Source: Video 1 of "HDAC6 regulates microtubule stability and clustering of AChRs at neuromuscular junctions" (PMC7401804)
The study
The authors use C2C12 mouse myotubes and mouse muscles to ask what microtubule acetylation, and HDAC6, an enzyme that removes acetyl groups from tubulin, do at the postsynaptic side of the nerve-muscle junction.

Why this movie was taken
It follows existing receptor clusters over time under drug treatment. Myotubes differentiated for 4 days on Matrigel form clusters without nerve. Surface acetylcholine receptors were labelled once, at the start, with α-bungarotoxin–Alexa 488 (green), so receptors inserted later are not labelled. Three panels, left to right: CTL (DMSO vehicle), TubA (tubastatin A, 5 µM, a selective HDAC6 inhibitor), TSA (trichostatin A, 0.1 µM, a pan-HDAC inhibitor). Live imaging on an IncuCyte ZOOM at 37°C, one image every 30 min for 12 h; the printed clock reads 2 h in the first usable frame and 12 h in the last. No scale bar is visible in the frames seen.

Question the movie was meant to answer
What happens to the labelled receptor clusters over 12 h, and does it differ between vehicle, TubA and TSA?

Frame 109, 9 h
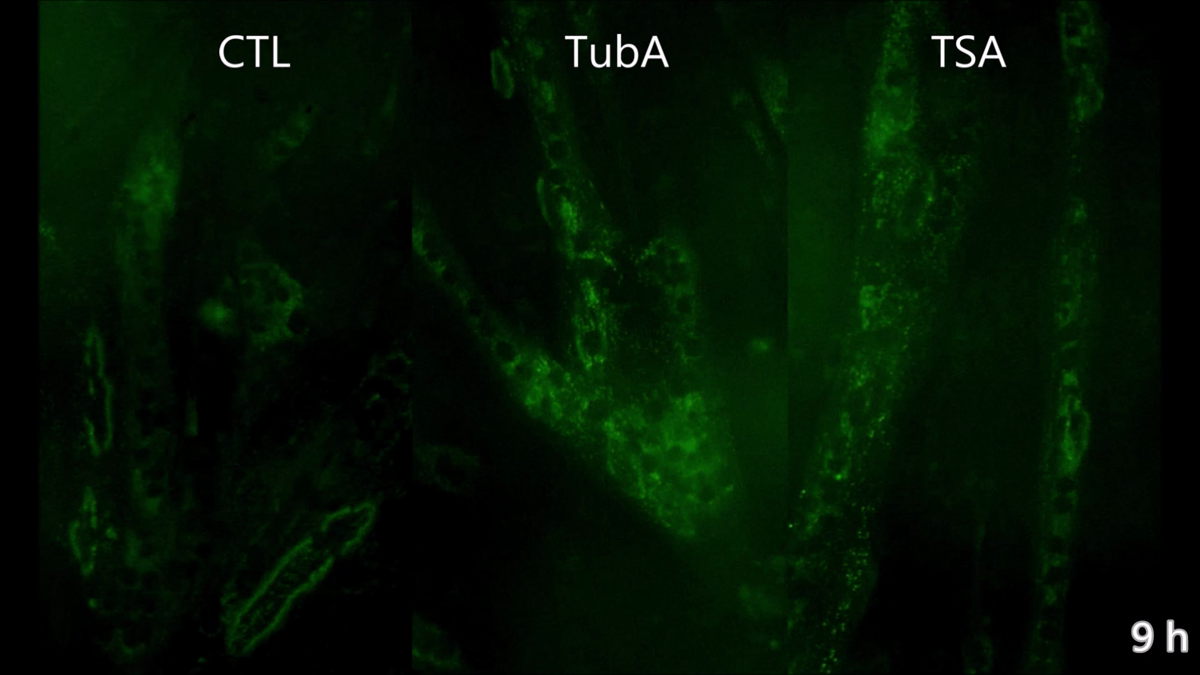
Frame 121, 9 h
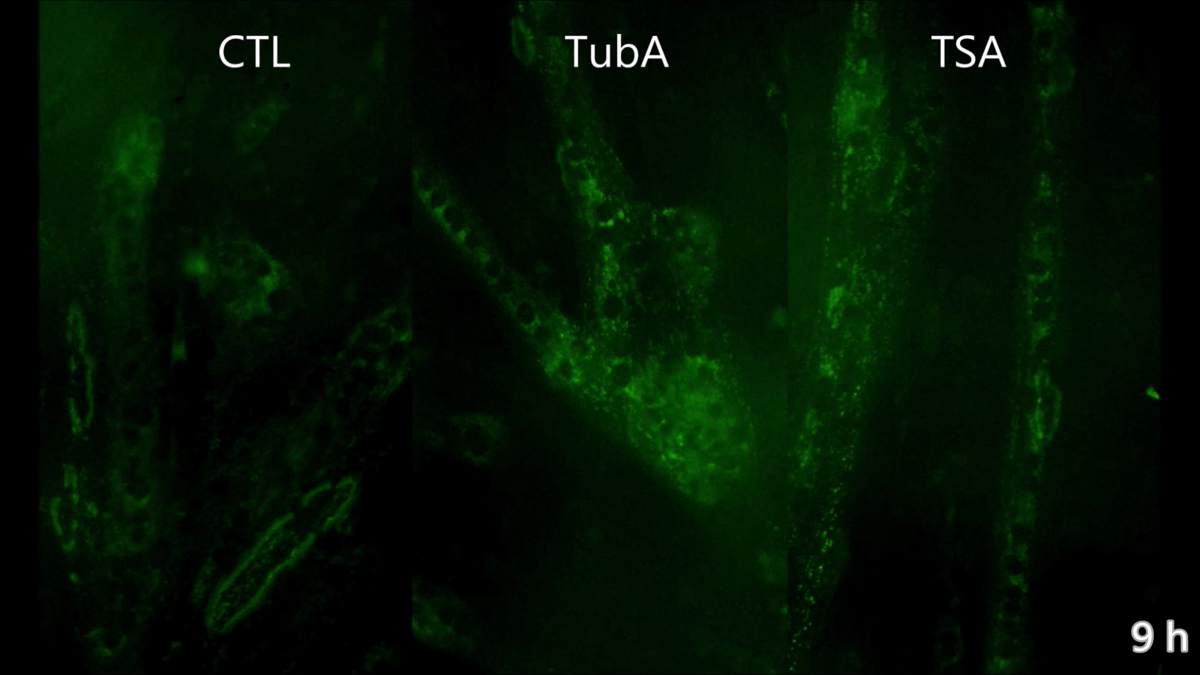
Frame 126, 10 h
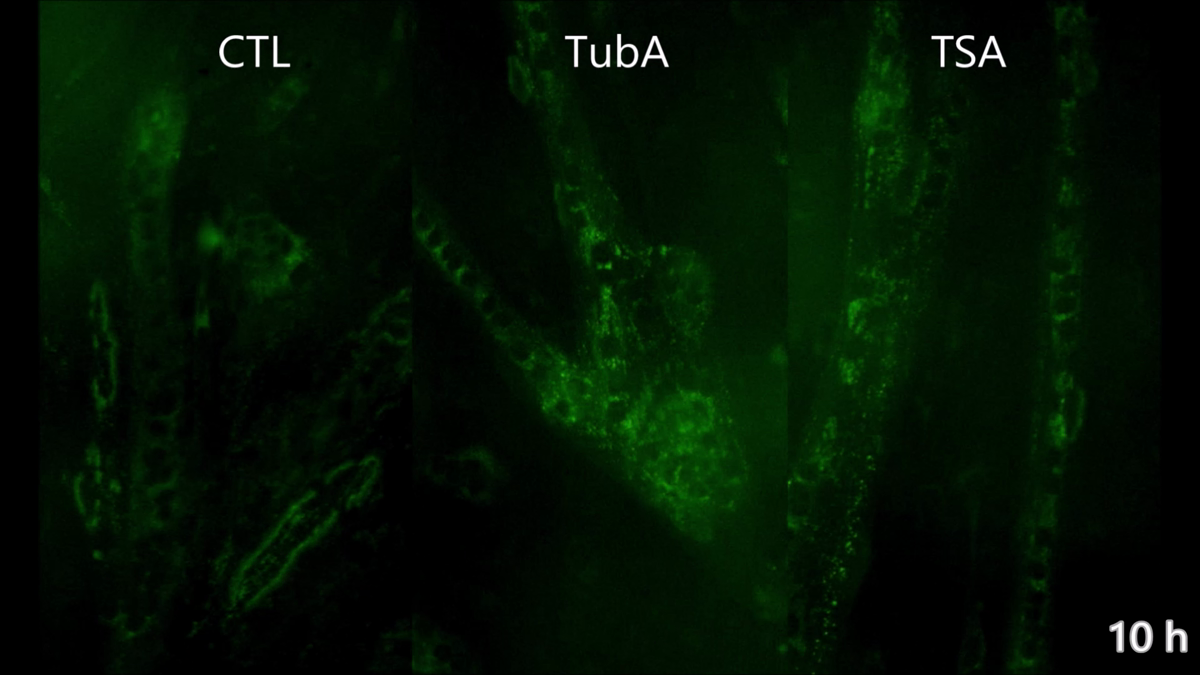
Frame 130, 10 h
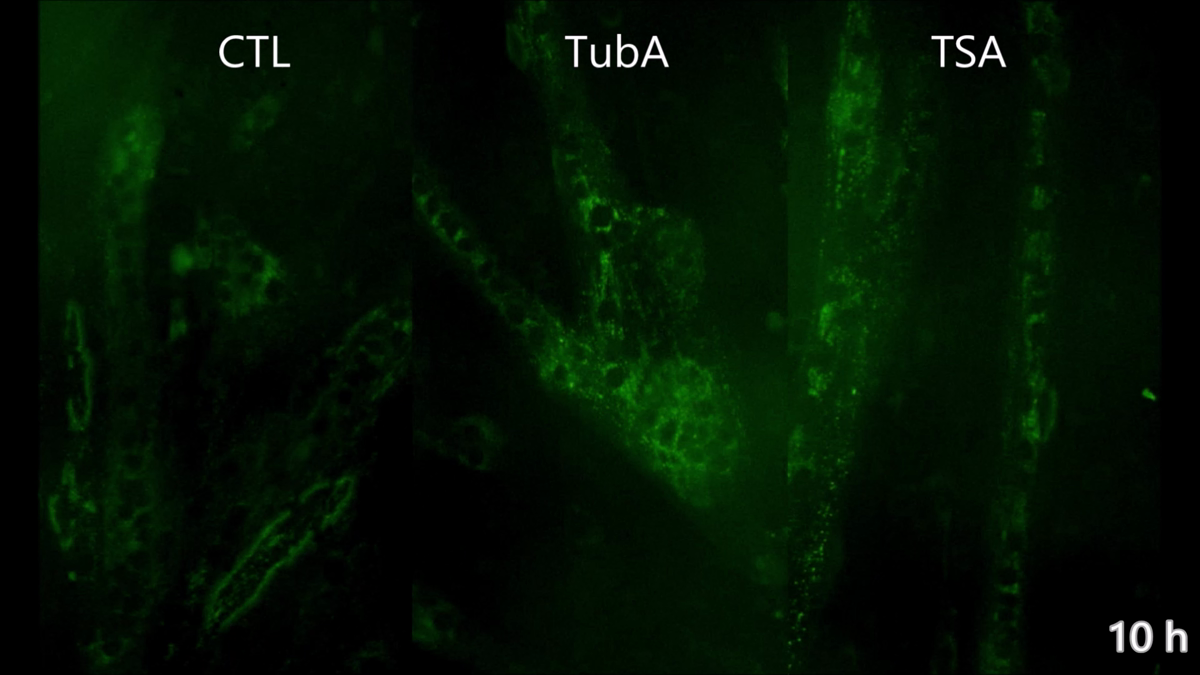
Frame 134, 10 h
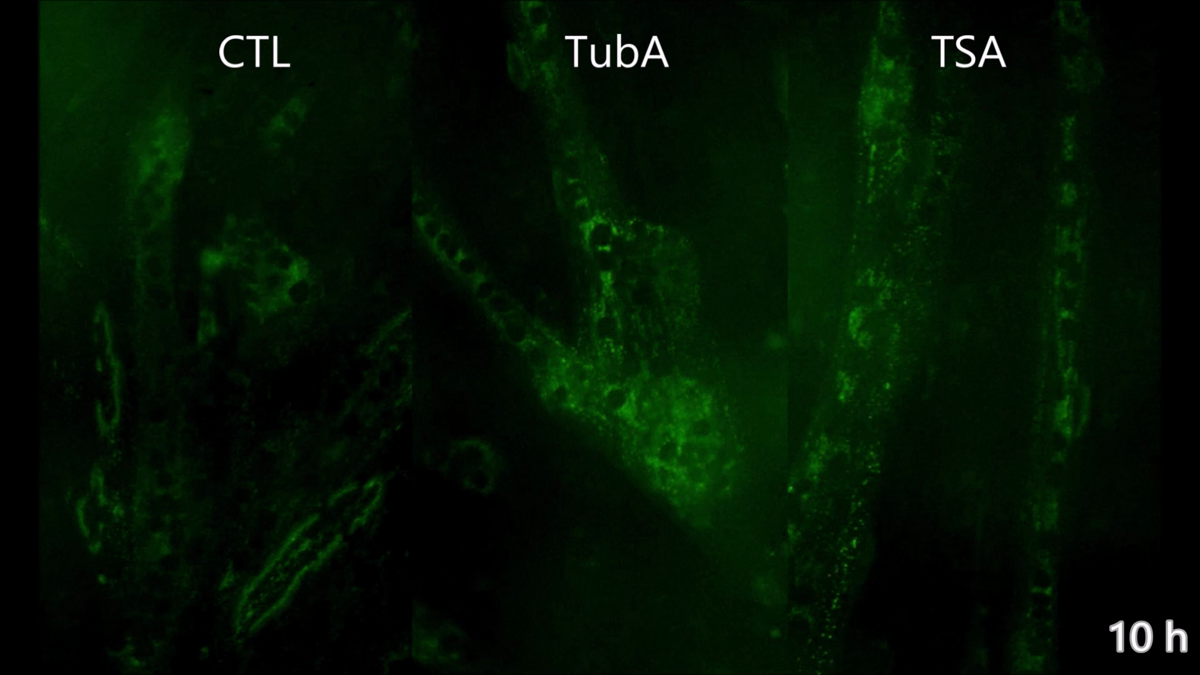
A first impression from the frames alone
Old label packs into bright blocks between neighbouring nuclei in both inhibitor fields. Seen: late in the record the narrow TSA myotube becomes a ladder of short bright blocks between round dark areas. Patches also coarsen and brighten between such areas in the TubA myotube. Vehicle shows granules near nuclei but no equally bright blocks in these views. Known from other work: HDAC6 takes part in aggresome transport and in autophagosome-lysosome fusion, and acetylcholine receptor turnover has been linked to autophagy. Inference: the inhibitors might slow disposal of internalised receptors, so label stays visible instead of being degraded. That would be an effect after endocytosis, separate from rim loss. Autofluorescence or nuclei simply displacing the cytoplasm into thin spaces could produce the same ladder.

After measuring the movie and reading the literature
Green label gathers between nuclei, drug or not
Over half a day, green signal in cultured muscle cells gathers into bright patches between neighbouring nuclei, but in this one movie untreated cells do it too, so it does not show that the drugs slow receptor disposal.

What the movie cannot test comes first. It has no unlabelled control, nuclear dye, organelle marker or surface strip, and one field per condition. Cause is therefore untested, and even the identity of the late signal as internal receptor is inferred.

What is seen is an increase in compact bright spots in 8 of 8 measured cell regions: 3 of 3 vehicle, 2 of 2 TSA and 3 of 3 TubA. Cell-free boxes stay almost empty. Clear blocks between nuclei are narrower than that: 2 of 3 vehicle and 2 of 5 drug regions by eye. The regular ladder is best in one tube, the narrow TSA myotube. There the axial peaks rise from 27 to 46, the gaps fall from 13 to 5, and the tube mean falls from 16.7 to 13.4.

The first reader's contrast with vehicle is partly right. Four of five drug regions have taller spots than every vehicle region (32-51 against 14-23), but one TubA tube (20) does not, and the best vehicle level exceeds two drug regions. Taller spots do not mean slower disposal. The paper reports that clusters leave the surface sooner with both inhibitors, so more label may simply have entered.

Several measurements limit my own reading. Signal above local background rises 9% in the TubA panel, changes little in vehicle and falls 7% in TSA, so simple redistribution is shown for one tube only, and the inhibitors disagree. Nuclear shadows are already present at about 3 h in all panels, so some signal was cytoplasmic or autofluorescent early. Oval-poor vehicle regions brighten. Early images are smoother in all panels, and single spots matched between images only 37-59% of the time.

The best account, at about 60%, is ordinary receptor internalisation with gathering near nuclei, shaped by the narrow spaces between them. Displacement by nuclei and autofluorescence may contribute. Slowed disposal by HDAC6 inhibition is about one in ten, and rests on a fusion defect known from dental pulp cells.

The paper counts surface clusters and does not mention internal label in the terms searched. Fig. 4E and 4G nevertheless show late granular or banded green, in vehicle as well; Fig. S2 does not address it. The nearest known work opened shows bungarotoxin-labelled receptors entering vesicles in muscle cells. Only the ladder layout is left as new. A fair test would follow label after surface stripping, with LAMP1 and a nuclear dye, with and without bafilomycin, plus unlabelled cells.

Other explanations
1) Nuclei displacing diffuse signal. FOR: gaps deepen 12.8 to 4.7 and blocks fit the spaces. AGAINST as sole cause: peaks rise about 70% above start and granules are visible, though early smoothing weakens this. Sole cause about 12%; contributor likely. 2) Slower disposal under HDAC6 inhibition (first reader). FOR: 4 of 5 drug regions have taller spots than all 3 vehicle regions; TubA panel total rises about 9% against 3% in vehicle; HDAC6 knockdown blocks autophagosome-lysosome fusion in dental pulp cells. AGAINST: 1 of 5 drug regions is below the best vehicle; TSA panel total falls about 7%, opposite to TubA; the measured ladder tube loses signal; drug cells had also lost more surface label, so entry and disposal are confounded. About 10%, untested. 3) Autofluorescence. FOR: oval-poor vehicle regions and small cells brighten, early nuclear shadows. AGAINST: granules appear as ovals fade. About 13% as main source. 4) Focus/compression: texture rises in all panels. AGAINST: rims stay sharp and bands span many images. About 5% as sole cause.

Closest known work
Nearest opened: PMC3934987 (passages): bungarotoxin-quantum-dot receptors in cultured muscle cells enter vesicles, move almost linearly and are described as destined for lysosomes, with microtubules needed for early-endosome trafficking. Same: bungarotoxin-labelled receptors internalised in muscle cells. Different: crosslinking-induced, no HDAC6 drug, no internuclear blocks in the passages read. Left as new: only the ladder layout over 12 h in living myotubes, in one movie, without markers. Also opened: PMC7401804 (source); PMC7991846 (passages): endo/lysosomal receptor vesicles in mouse muscle, citing autophagic degradation, no HDAC6; PMC3776120 (beginning): MuRF1/Bif-1 with receptor in endocytic structures; PMC7732691 (passages): HDAC6 knockdown blocks autophagosome-lysosome fusion, effects differ by cell type, no receptor; PMC9675748 (passages): tubastatin A in mdx muscle, static receptor shape. Abstract only: PMC2676252, centrosome proteins at the nuclear surface in muscle cells.

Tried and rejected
Whole-tube measures mixed ovals with blocks; rows past about 580 overlap the printed clock and were dropped. The first vehicle triangular box touched a round bright body; redrawn. TubA and wide-TSA early values include ovals, so they are not clean baselines. My earlier statement that label is rearranged rather than built up holds for one tube only; panel totals rise in TubA, so it is narrowed. Persistence of single blocks failed to give a convincing number (0.37-0.59, no chance control). Fixed boxes cannot settle totals because cells move.

